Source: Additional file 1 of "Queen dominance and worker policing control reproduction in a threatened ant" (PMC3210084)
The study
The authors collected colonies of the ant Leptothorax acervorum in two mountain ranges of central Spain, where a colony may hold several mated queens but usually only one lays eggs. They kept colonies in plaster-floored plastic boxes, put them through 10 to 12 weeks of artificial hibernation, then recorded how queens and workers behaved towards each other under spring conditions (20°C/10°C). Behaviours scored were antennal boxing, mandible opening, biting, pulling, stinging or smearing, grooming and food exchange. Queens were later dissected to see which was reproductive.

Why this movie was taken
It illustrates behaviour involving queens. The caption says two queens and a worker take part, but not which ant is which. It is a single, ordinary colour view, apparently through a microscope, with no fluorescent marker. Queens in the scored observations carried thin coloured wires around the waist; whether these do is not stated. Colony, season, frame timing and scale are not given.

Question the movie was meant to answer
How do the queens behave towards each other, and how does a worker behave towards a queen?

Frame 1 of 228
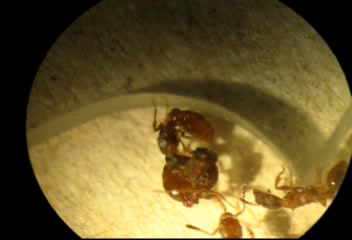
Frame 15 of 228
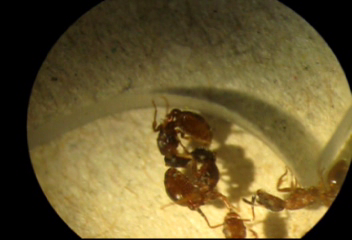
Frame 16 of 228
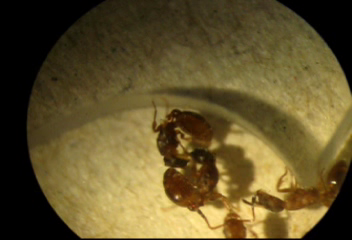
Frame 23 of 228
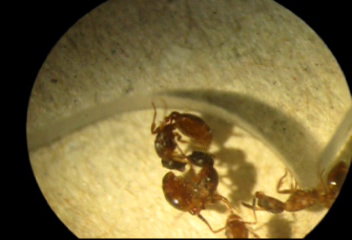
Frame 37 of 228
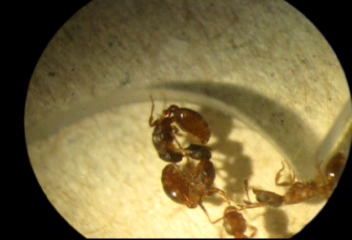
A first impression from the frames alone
One queen is held from both ends: rival at the head, worker at a hind leg. Seen: the lower queen stays linked to the upper queen at the head while one hind leg runs into the front of the worker's head from first to last frame. The leg is clearest after about frame 140. The upper queen has no worker on her. Known: ants often immobilise opponents by gripping appendages, and workers of this species can treat queens unequally. Inference: this could be joint aggression, in which a queen and a worker together restrain one victim. It could also be a worker separating fighters, or a worker seizing whichever queen was nearer. The background lists worker and queen behaviours but does not mention a worker acting on a queen already engaged in a fight.

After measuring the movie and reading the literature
Worker grips leg of a fighting queen
In this one clip a worker stays joined by the mouth to one queen's leg while that queen grapples with a rival, as the authors' caption already says; whether the worker and the rival act together is not shown.

What cannot be tested comes first. One clip of one queen pair, with no arrival, rank or outcome, cannot show whether worker and rival act together, why the worker took this queen, or whether it recurs. The mouthparts are not resolved.

Two queens of Leptothorax acervorum are locked head to head by the nest wall, gasters curled towards each other, and a worker faces the lower queen from behind. The first reader reported a queen held at both ends.

The worker's end holds up as a lasting link. A jointed leg joins the rear of the lower queen to the front of the worker's head in 16 of 16 evenly spaced frames, and no worker is on the upper queen in those frames. A dark, warm-coloured structure lies ahead of the worker's mouth in 228 of 228 frames. That test is not specific: sectors beside the head also pass in 141 to 192 frames as antennae cross them, and shadow thickens the forward signal. It shows an unbroken structure, and the crops identify it as a leg. The worker's head moves with the lower queen's gaster (r up to 0.63) and not with the upper queen's, but pulling cannot be told from being dragged.

The other end is less clear than reported. Limb-like bars link the heads in 24 of 24 crops, reaching the lower queen's mouth. The upper queen's mandible end faces open plaster in about 10 of 24, overlaps the lower queen's forelimb or the bars in about 9, and has thin filaments beside it in about 5. I lean only slightly, about 60%, to the lower queen holding a limb or antenna of her rival. That the rival holds her is not excluded, so 'held from both ends' is unproven rather than refuted.

The event is in the paper. The caption says that the queens bite, pull and try to sting each other and that one is at the same time attacked by a worker. The text describes prolonged pulling by workers on queens' legs and antennae, at times by several workers. Figure 2 plots it, and Figure 1 gives attack rates. The discussion offers workers as agents of the dominant queen, yet worker aggression did not predict who reproduced. Among other papers opened, Cardiocondyla workers take sides in a fight between two males, with identities and outcomes known.

Proximity would suffice here: the lower queen lies exposed on the worker's side. Partisanship and fight-breaking stay open. What remains is known worker leg-pulling during a queen fight, with an alliance neither shown nor excluded.

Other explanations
Probabilities for motive are judgement, not measured.
1. Proximity: worker took the nearer or exposed queen. For: the upper queen is against the wall, the lower one on the worker's side. Against: nothing in the clip. About 45%.
2. Partisan attack or policing in favour of the upper queen. For: paper discusses workers as agents of the dominant queen; besmearing in L. gredleri elicits worker attack. Against: worker aggression did not predict reproductive status (P=0.83), besmearing not observed in Spanish colonies, one worker only, rank unknown. About 35%.
3. Separating fighters. For: distance 75 to 88 px, worker on the far side. Against: queens still joined at frame 228; not among listed behaviours. About 10%.
4. Licking or overlap only. For: mouthparts unresolved, side sectors also positive. Against: continuous link in viewed frames, caption says attacked. About 10%.
Separate question, direction at the heads: lower queen holds upper's limb or antenna about 60%; upper holds lower's limb or antenna, or mutual tangle, about 40%.

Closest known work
Nearest: PMC3210084 (opened, source). Same movie and same reading of worker attack during a queen fight. Left as new: only which of the two queens, and the doubtful direction of hold at the heads.
PMC10405452 (opened in passages): Cardiocondyla workers over-proportionally attack the moribund infected male in two-rival fights; same logic, different sex and genus, with identity and outcome known.
PMC3424134 (passages): besmeared Cardiocondyla males elicit worker attack; worker attacks on winner and loser counted.
PMC7882922 (passages): Temnothorax workers bite queens' legs and expel or kill queens; not during a queen-queen fight.
PMC3990625 (passages): L. acervorum queens drag on legs or antennae; worker aggression too rare to test.
PMC12106350 (passages): L. gredleri hierarchies; no worker intervention in passages read. PMC4813118 (keyword search, no match). PMC6639317 (passages): queen execution, no leg-holding detail found. Gill and Hammond: known only through the source paper.

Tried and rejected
Arc test as proof of a grip: side sectors also pass in 141-192/228 frames, so it supports only an unbroken forward structure. Mask connectivity: 42 frames, short gap. A check: no output. Displacement correlation as proof of pulling: cannot tell pull from drag. Direction at the heads: crops and averaging give about 10/24 for and about 9/24 against or overlapping, so my earlier stronger wording is narrowed. Queen wires: none recognised by eye. Force, speed, duration: no scale or frame interval.

